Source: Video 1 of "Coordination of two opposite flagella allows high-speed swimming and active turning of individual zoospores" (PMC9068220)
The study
The authors film zoospores of the plant pathogen Phytophthora parasitica, spores about 10 µm in size with two different flagella, and combine tracking, high-speed imaging and modelling to study how single cells swim and how each flagellum contributes.

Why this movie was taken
It is the low-magnification recording used to collect swimming trajectories. Zoospores at low concentration swim in plain water, in an uncovered film about 100 µm thick on a glass slide. Transmitted-light microscopy, 4× objective, captured at 60 fps for 60 s; the file has 452 frames, so about 0.13 s per frame if evenly spaced. There is no fluorescent marker; the cells appear as small bright spots on black, and flagella are not visible at this scale. Magenta circles and coloured lines are overlays from tracking (TrackMate in Fiji plus manual tracking): the circles appear to mark tracked cells and the lines their paths. The meaning of the line colours, and the green mark at top left, are not explained. Single panel; printed clock 00:00:00 to 00:01:00; scale bar 200 µm.

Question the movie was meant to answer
What paths do individual zoospores follow in water over one minute, and how do their speed and direction vary over time?

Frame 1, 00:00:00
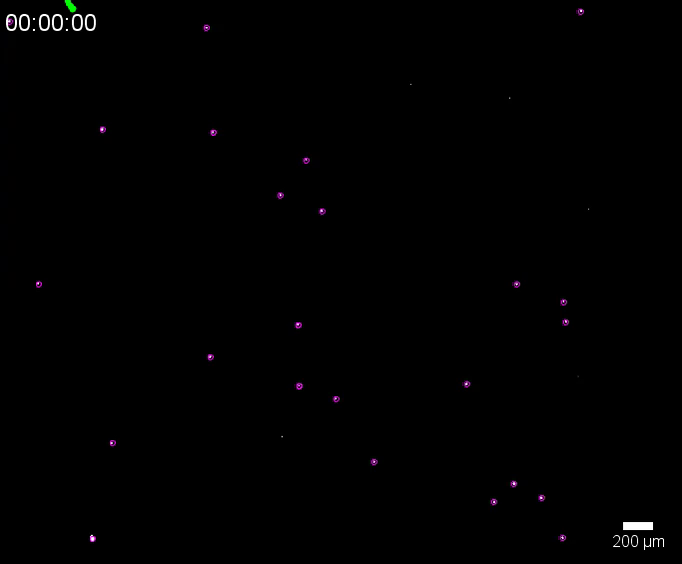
Zoospores are the dispersal cells of *Phytophthora parasitica*: single, wall-less cells about 10 µm long that must reach a host root before their internal reserves run out. From other work, each carries two flagella inserted in a ventral groove. The anterior one bears stiff tubular hairs (mastigonemes) that reverse the thrust of its wave, so its beating pulls the cell forward; the posterior one is smooth, and its part in propulsion and steering is a question of this study. Pauses in swimming with a change of heading, and eventually loss of the flagella and encystment, are also known in zoospores.

Here the cells swim in plain water with no deliberately imposed chemical gradient, so their paths should mostly reflect intrinsic motility, although the film's two boundaries could guide them.

At time zero about two dozen tracked zoospores are scattered across a field roughly 4.6 mm wide, without an obvious common gathering point. Most lie hundreds of micrometres apart, and even close pairs are over ten body lengths apart, so contacts should be rare and each cell can be read as an individual. A few fainter, untracked specks may be out-of-focus cells or debris. A single frame cannot show which cells are swimming, paused or already encysted.

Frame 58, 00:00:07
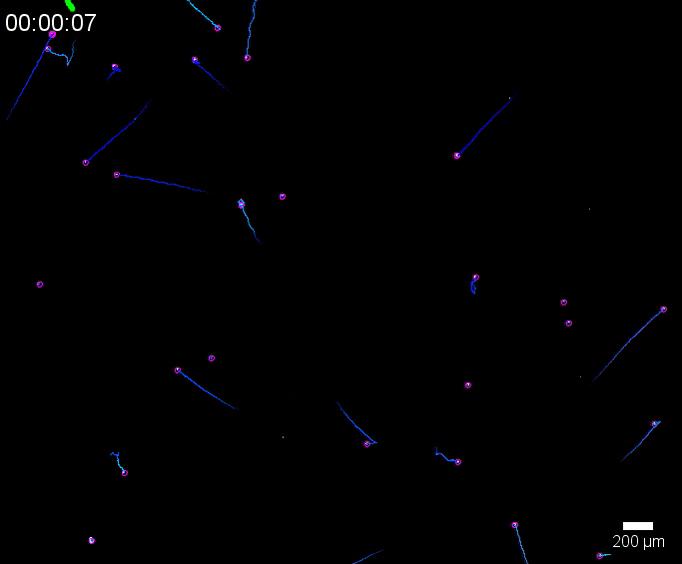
Most zoospores turn out to be swimming, and they travel in long, nearly straight runs broken by short stalls and abrupt changes of heading. The fastest sustained swimmer crosses about 1.5 mm in just over 7 s, roughly 205 µm/s or about 20 body lengths per second. Such smooth runs imply steady flagellar thrust and a well-held heading. The tracking tails fade, so they show only the last few seconds.

Other cells interrupt their runs. One stalls, doubles back and runs straight before turning sharply again; another covers about 1 mm, then stops within about a second. A few stall and shuffle or loop within a couple of hundred micrometres. Turns occur at different times in well-separated cells, which favours intrinsic reorientation, probably a temporary change in flagellar beating, over collision or a shared current.

About seven tracked cells stay almost in place, drifting at most some 20 µm. They may be encysted, deflagellated or in a long pause.

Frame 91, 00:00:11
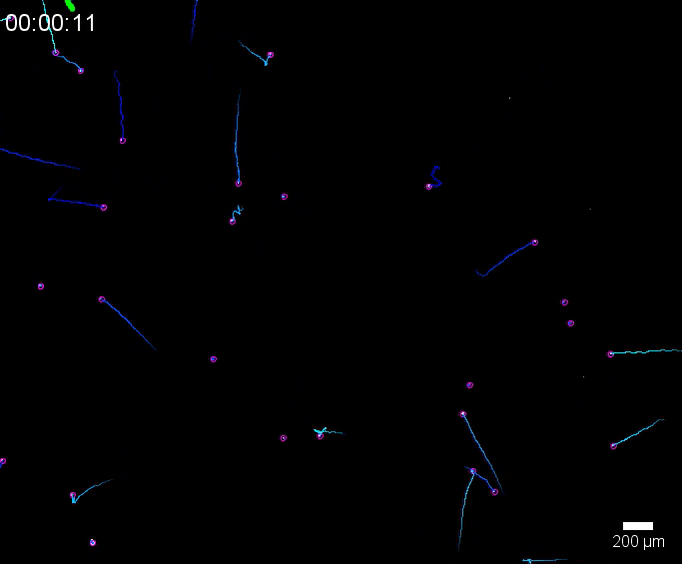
Zoospores continue to alternate between runs and brief reorientations, and they regain nearly full speed after turning. One cell brakes at the end of a run, swings through roughly 120–130° within about a second, then leaves straight at roughly 190 µm/s, close to its earlier speed. This suggests that the turn briefly interrupts propulsion and that the same running beat then resumes. Which flagellum redirects the cell cannot be resolved here.

Stalls vary in length and are reversible. One cell that had been shuffling near the top sets off and covers nearly 0.5 mm, while another keeps looping for several seconds before edging away. Meanwhile, one runner holds its heading for over 0.8 mm. Two swimmers cross paths well over 100 µm apart without deflecting, again favouring intrinsic turning over encounters.

The stationary cells shift only 5–20 µm, mostly in a shared direction. This is probably passive drift, far too slow to explain the swimming.

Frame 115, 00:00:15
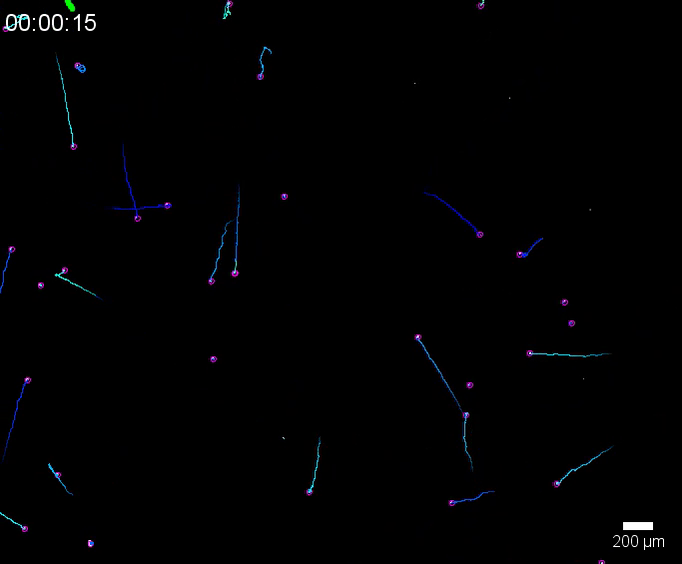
Zoospores show that a reorientation can end in several ways before propulsion resumes. One runner approaching from the left half's centre stalls for about half a second, then starts off at roughly 120° to its old course. Another, lower left, turns back almost along its own path. A third, near the upper-left corner, slows and circles within a loop only about 50 µm wide. Such tight circling suggests that its flagella still beat but with a persistent sideways bias, unlike a full stop; surface effects could also contribute.

Stalls remain reversible: the cell that had been looping right of centre now runs straight at about 170 µm/s. Straight swimmers mostly cover 120–195 µm/s, so cells differ in running speed as well as turning. Left of centre, the faster of two runners heading the same way comes within about 160 µm of the other and, in less than a second, brakes from about 190 µm/s almost to a halt, while its neighbour holds course. At some 16 body lengths this is probably a coincident lapse in thrust, like those of more isolated cells.

One stationary cell loses its tracking circle, but a faint speck remains in place, so it probably did not swim away.

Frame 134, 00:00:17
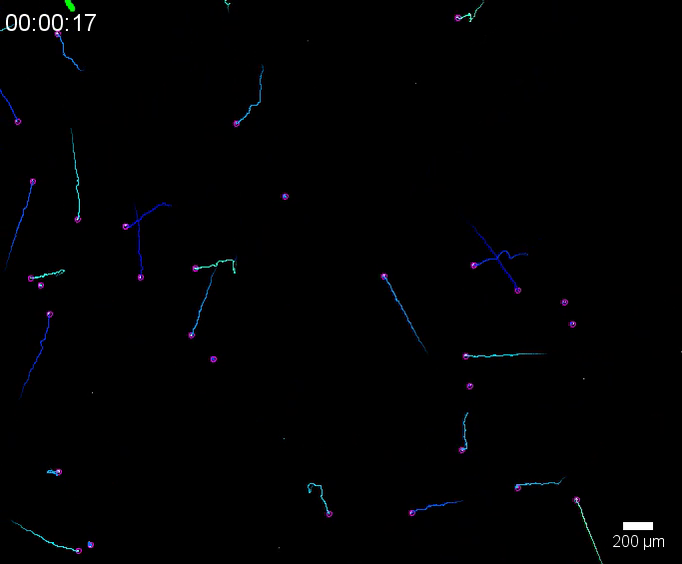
Several zoospores reorient within these roughly 2.5 s, and some do so in stages. One runner left of centre halts, backs up its own course for under 100 µm, then turns about 90° and leaves at a slower, wavering pace. Another nearby swings through roughly 150° and runs off. A third, in the right half, makes a U-turn and retraces its path. Probably the running beat is disturbed and re-established more than once before a heading is held.

The tight circler near the upper-left corner breaks out and travels about 250 µm, supporting the idea that its flagella were still beating. By contrast, the lower-left cell that turned back is now shuffling within about 100 µm, so a reversal need not restart a run.

In the right half, two swimmers pass about 60 µm apart: one keeps straight, the other's path kinks. It had already stalled beforehand, but a hydrodynamic effect cannot be excluded. Undisturbed runners keep 170–190 µm/s.

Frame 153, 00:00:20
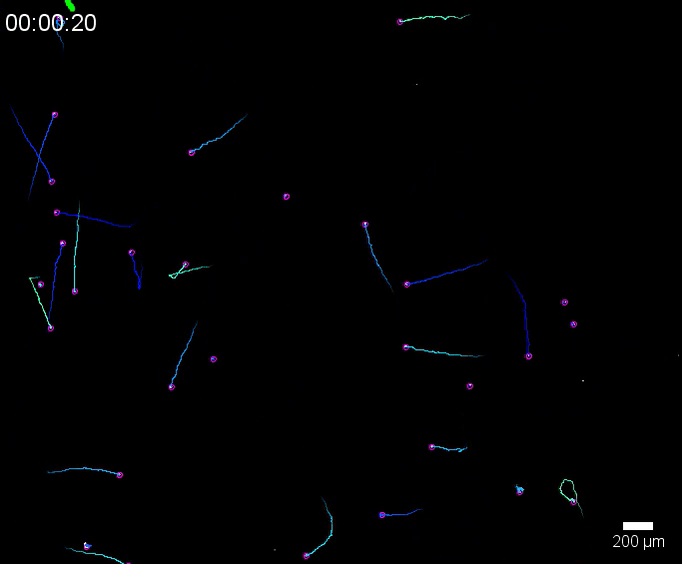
Zoospores reorient in two visibly different ways. Some stop and restart: left of centre, one runner stalls for roughly half a second, then heads almost straight back at about 150 µm/s, and a neighbour also doubles back. Others steer while moving. The lower-right runner draws a closed loop about 100 µm wide, and one near the bottom bends through a smooth arc. Steering without a halt suggests continued thrust with a sideways imbalance, perhaps from changed beating of one flagellum, whereas a halt suggests that forward thrust is lost or cancelled.

Recovery is common: the lower-left shuffler runs off at about 160 µm/s, and the right-half cell with the kinked path now goes straight at about 180 µm/s. A lower-right cell, by contrast, has stopped and only jitters locally.

Near the left edge, two oncoming runners cross about 55 µm apart in projection, and both hold course. This weakens a hydrodynamic explanation for the earlier kink, although their depths are unknown.

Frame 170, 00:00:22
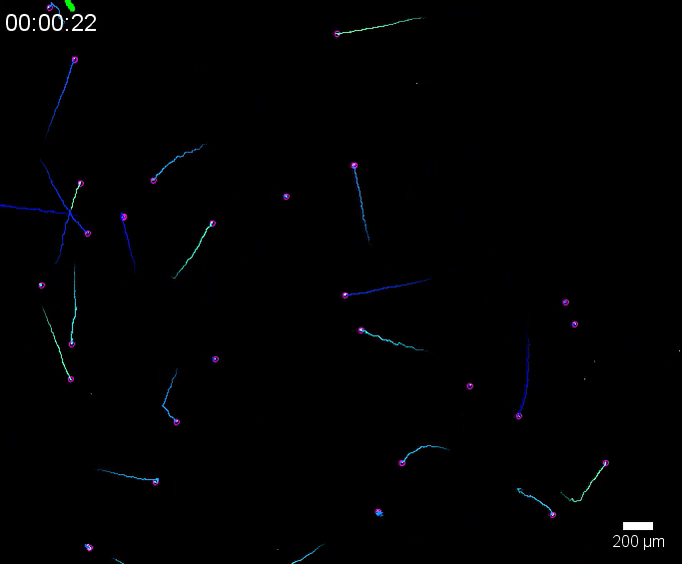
Two zoospores near the left edge give the closest encounter so far: their paths cross, and they pass within about 20 µm, some two body lengths, in projection. Both keep swimming at about 180–190 µm/s. The upward swimmer holds its course, while the downward swimmer bends by only 10–20°. The tracker restarts the upward cell's path at the crossing, but smooth motion on either side supports passage without a rebound. Near approach thus need not trigger a turn, although a weak hydrodynamic effect, or separation in depth, remains possible.

Elsewhere, isolated cells stop unprompted. The left-half cell that had doubled back halts again after a short straight run, and two others, near the bottom and lower left, also stall. Meanwhile the lower-right jitterer leaves at about 120 µm/s, so its stop was a pause, not encystment. Its looping neighbour makes a sharp turn and runs straight at about 160 µm/s, suggesting that its sideways bias was also temporary.

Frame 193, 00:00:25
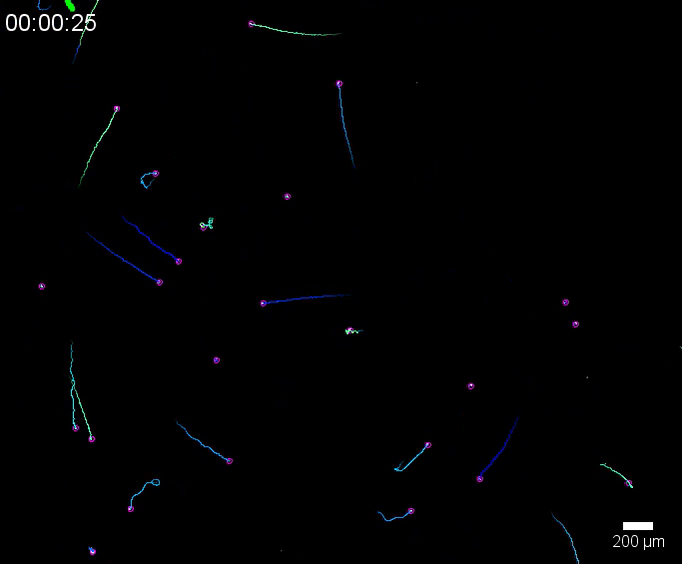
Zoospores that stop take very different times to re-establish a run. Right of bottom centre, one reverses almost completely within about half a second and leaves at about 175 µm/s. The left-half cell that had halted turns about 140° and runs off at about 160 µm/s. A lower-left cell takes roughly 1.5–2 s, tracing a loop only about 50 µm wide before heading back.

Two other former runners do not recover in these 3 s. One left of centre coils within about 100 µm, and one near the centre zigzags, netting only about 25 µm/s. Such active shuffling suggests that the flagella still beat but do not sustain thrust along one axis.

Both cells from the earlier close crossing continue for over 0.5 mm at 180–190 µm/s, so the encounter triggered no delayed turn. Near the left edge, a faster swimmer crosses the path another had left about a second before; its path wavers slightly, but it does not follow the leader's track.

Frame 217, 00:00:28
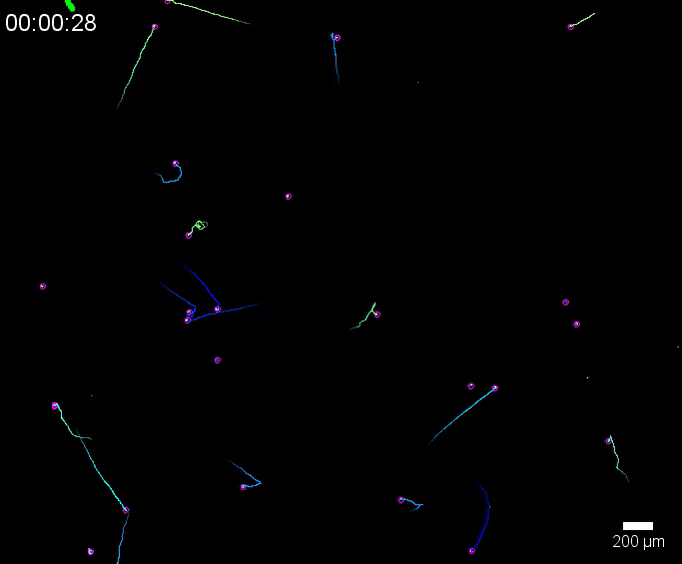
Zoospores now meet more often, and here an encounter coincides with braking. Left of centre, three runners converge. One of the parallel pair brakes and turns sharply while still at least 100 µm from the oncoming cell, well beyond flagellar reach, then lingers in a tight loop. The oncoming cell keeps nearly full speed until it passes about 40 µm away, then stops within about half a second and rests beside the looping cell. The pair's other member also slows, roughly half a second after the first, close to the path the oncoming cell had already left. Hydrodynamic or chemical influence cannot be excluded, but coincident intrinsic stops fit too, and three cells are too few to call this aggregation.

Near the left edge, one swimmer turns more than 90° across its neighbour's path, about 30 µm from it. The neighbour bends slightly and keeps about 200 µm/s, while the turner later stalls alone.

Isolated cells also reverse, near the top and in the lower half. The coiling cell left of centre and the central zigzagger both move off, though the latter soon turns again, so these were long reorientations.

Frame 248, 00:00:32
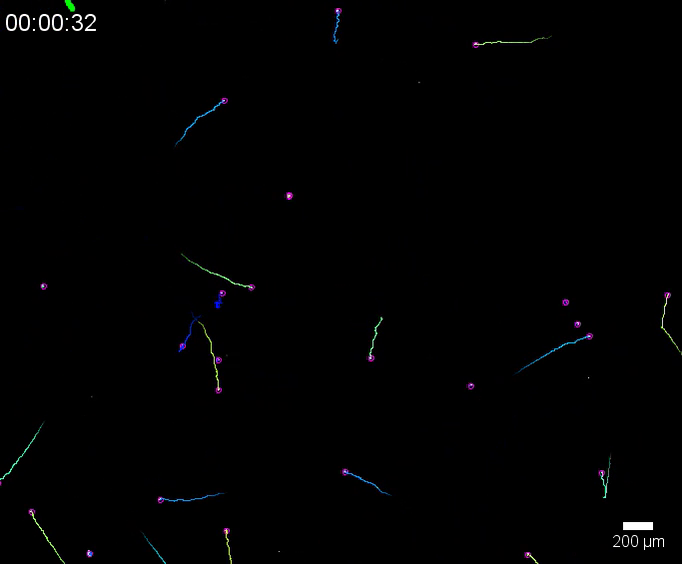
The three converging zoospores disperse, so their meeting was transient rather than the start of aggregation. The oncoming cell, which had halted beside the looping cell, backs away along its own path, and the two then close to about 20 µm, within a couple of body lengths in projection. They leave at once on diverging paths, one wavering but fast (about 180 µm/s), the other at roughly 100 µm/s before turning back again; the tracker restarts one path, so which cell is which is uncertain. The third shuffles for about 3 s before edging away. Three neighbouring stalls are suggestive of mutual influence without proving it.

Yet the faster leaver then passes within a few tens of micrometres of a stationary cell, and neither visibly responds. Proximity alone is therefore not enough to stop a swimmer.

Recovery continues elsewhere: the former coiler turns once more and runs at about 165 µm/s, and the stalled cell near the left edge leaves at similar speed. Near the top, a cell restarts only weakly after 2–3 s, probably without full thrust. At lower right, an isolated runner reverses, again fitting intrinsic turning.

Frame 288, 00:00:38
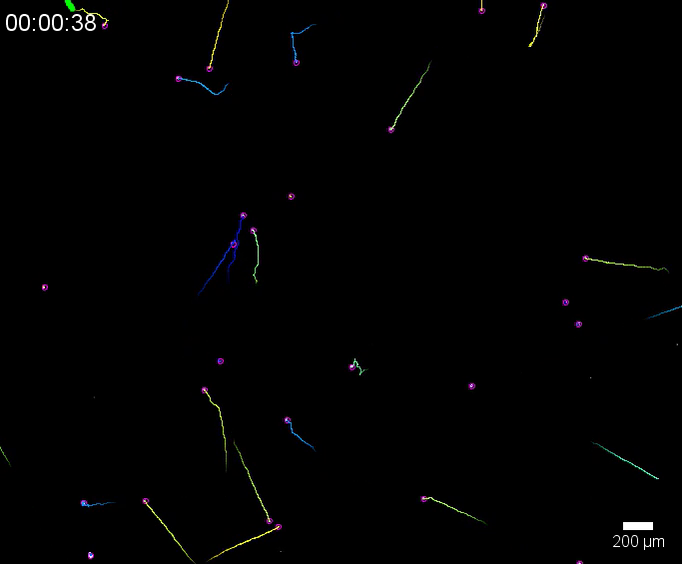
Two of the three zoospores that had met left of centre come near each other again, about 100 µm apart. The slower leaver turns back up and runs at roughly 180 µm/s, while the former shuffler sets off the same way at about 140 µm/s. A third, the former coiler, newly arrived, halts about 130–200 µm from the shuffler, turns and also heads up, regaining speed gradually. Shared headings hint at mutual influence, but three cells could coincide. The leaver then stalls near the path the shuffler crossed nearly a second earlier. Any flow should have vanished by then, so an intrinsic stall is the simpler explanation.

Below them, two runners pass in opposite directions about 90 µm apart at roughly 180 µm/s, neither deflecting.

Elsewhere, both turning styles recur: an upper-right cell bends smoothly without stopping, while the centre cell shuffles within about 100 µm for some 4 s. At lower right, the reversed cell turns sharply again within about 2 s and resumes running, so turns can come in quick succession.

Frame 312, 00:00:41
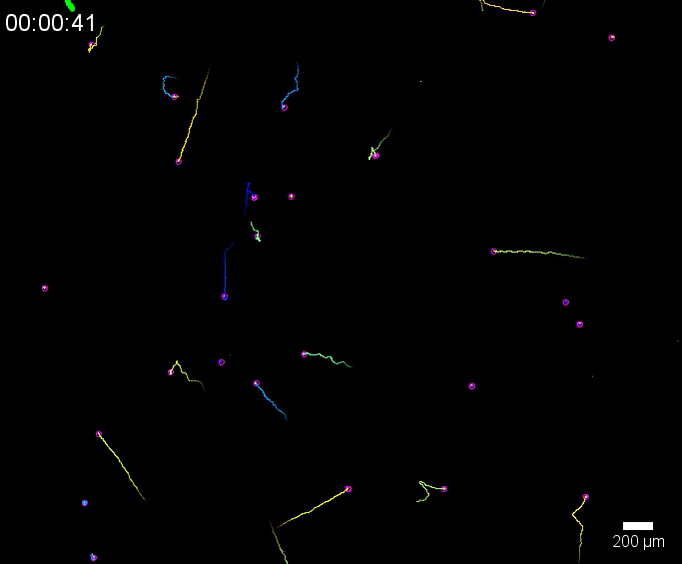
The three zoospores left of centre stop sharing a heading, which weakens the case that they were influencing each other. The newcomer halts first and then shuffles within about 100 µm, so its recovery did not hold. The leading shuffler stops 1–2 s later and drops back. The stalled leaver turns downward and runs at about 165 µm/s, but brakes again after some 350 µm. These staggered stops end over 250 µm apart, too far for flagellar contact and more like independent lapses in thrust.

Near the bottom, two runners cross about 70 µm apart and both hold straight courses. Right of the upper centre, an isolated swimmer stops unprompted and shuffles, while another farther right runs on at about 190 µm/s.

Recovery can also be partial: the centre shuffler now makes way on a wavering path at only about 100 µm/s, probably without fully coordinated beating. A recent swimmer at lower left stays put for some 3 s, but a long pause cannot yet be told from encystment.

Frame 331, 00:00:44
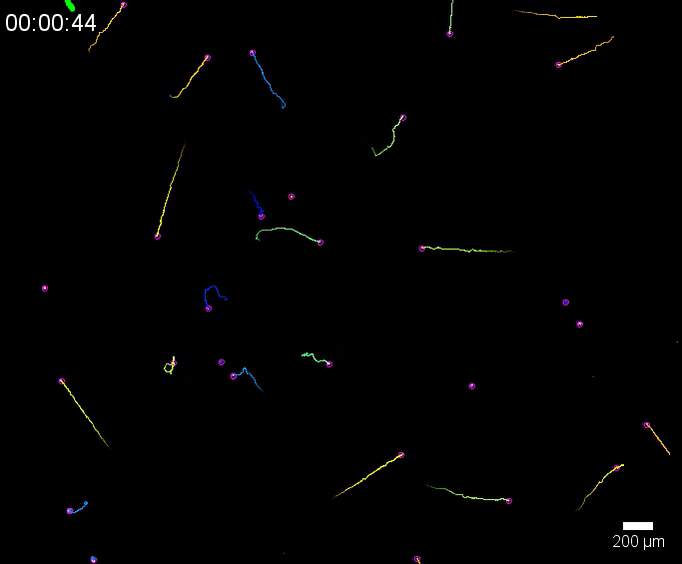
Several zoospores regain sustained propulsion within these roughly 2.5 s, while others lose it independently. Of the three watched left of centre, the newcomer sweeps through an arc and then swims at about 190 µm/s. The leaver does not fully stop but hooks round within about 150 µm, and the shuffler slows to about 40 µm/s. Their divergent behaviour again points to flagellar states set cell by cell.

The lower-left cell that had been resting for several seconds moves off again, covers a little over 100 µm and then nearly halts. Lack of movement thus need not mean encystment, although this recovery is short-lived. Near the upper-right corner, a cell with no earlier visible spot at its position runs at about 160 µm/s. It probably swam up or down into view, so its missing tail does not show that it had been resting.

Near the top, a stalled cell turns back at about 175 µm/s. At lower right, an isolated swimmer abruptly reverses. Undisturbed runners mostly hold 185–205 µm/s, showing no general loss of propulsion.

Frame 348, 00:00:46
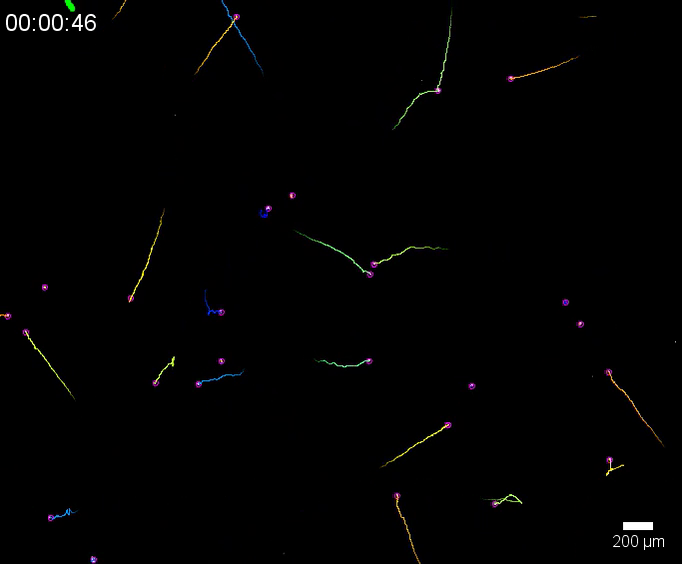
Two pairs of zoospores converge, bringing near-contact without evidence yet that it alters propulsion. In the upper middle, a descending runner (about 170 µm/s) and a slower cell that curves 30–40° toward it end at a single tracked spot, within perhaps 20–30 µm in projection. Near the centre, the newcomer and an oncoming runner close to about 70 µm at roughly 190 and 140 µm/s, without abrupt braking. The curve could be attraction or ordinary steering; neither outcome is visible yet, and depth is unknown. Near the top, two others cross about 90 µm apart and hold course.

Isolated cells again turn alone: one near the bottom right reverses within about half a second and runs at roughly 130 µm/s, while its right-hand neighbour only shuffles. Left of centre, the shuffler circles within about 50 µm and the hooking leaver nearly stalls, hundreds of micrometres apart. Another cell breaks out of its tight loop, so that sideways bias was also temporary. The fastest runners still keep 190–205 µm/s.

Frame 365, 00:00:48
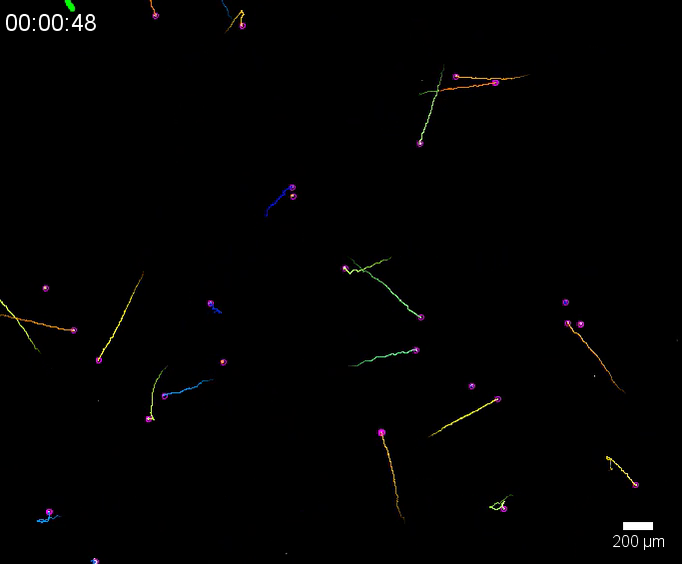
The two zoospore pairs that were converging now separate, and near-contact proves compatible with unbroken propulsion. In the upper middle, both partners swim on at roughly 170 µm/s. The tracker restarts one path, but smooth headings suggest they simply passed, so the earlier curve need not have been attraction. The one heading right then meets another runner head-on, about 55 µm away, and both hold course. Near the left edge, two swimmers cross within roughly 35 µm, also undeflected. Depth is still unresolved.

The central pair differs: the newcomer keeps about 195 µm/s, while its partner loses speed after crossing the newcomer's path, then turns as the gap widens. A delayed response is possible, but so is an intrinsic lapse in thrust, like the one in the isolated cell near the top that doubles back.

At lower right, the recently reversed swimmer hooks around again and runs at about 150 µm/s. The tight circler left of centre also escapes, at roughly 105 µm/s, but halts again about 60 µm from a stationary cell that shows no response. That cell may be encysted or resting.

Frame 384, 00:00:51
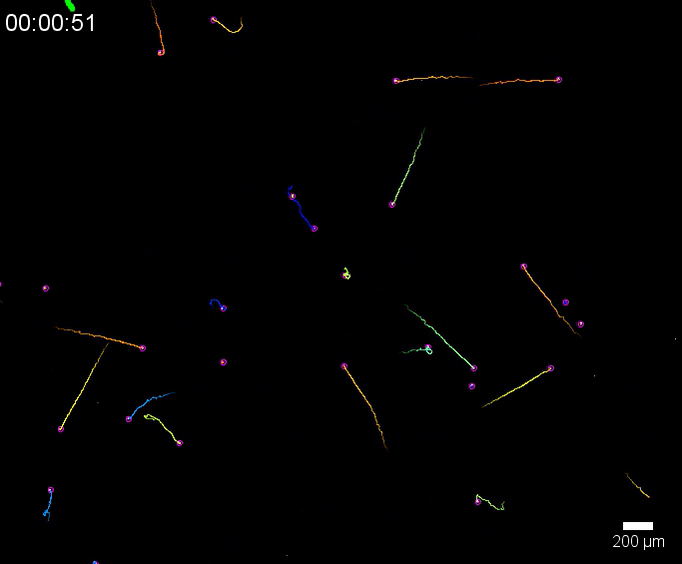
Zoospores that met in the upper middle and top right all run on straight at about 155–180 µm/s, so near-contact produced no delayed turn. Left of centre, the former tight circler reorients before it reaches its stationary neighbour: halted some 50–60 µm away, it swings through roughly 110°, then passes the stationary cell within about a body length in projection and leaves at about 130 µm/s. The stationary cell stays put. Because the turn began before the closest approach, contact of the cell bodies did not start it; an intrinsic reorientation is simpler.

The newcomer keeps about 190 µm/s, while its former partner still coils within about 70 µm after 2.5 s, so its thrust remains off-axis although the neighbour is long gone. Another cell the newcomer passes, at about 120 µm, also halts and curls; at that distance, coincidence is likely.

At lower left, a stalled cell recovers to about 180 µm/s while a slower swimmer passes roughly 100 µm away, unchecked at about 110 µm/s. Near the top, a cell steers through a smooth U-turn, slowing to about 50 µm/s but never fully stopping.

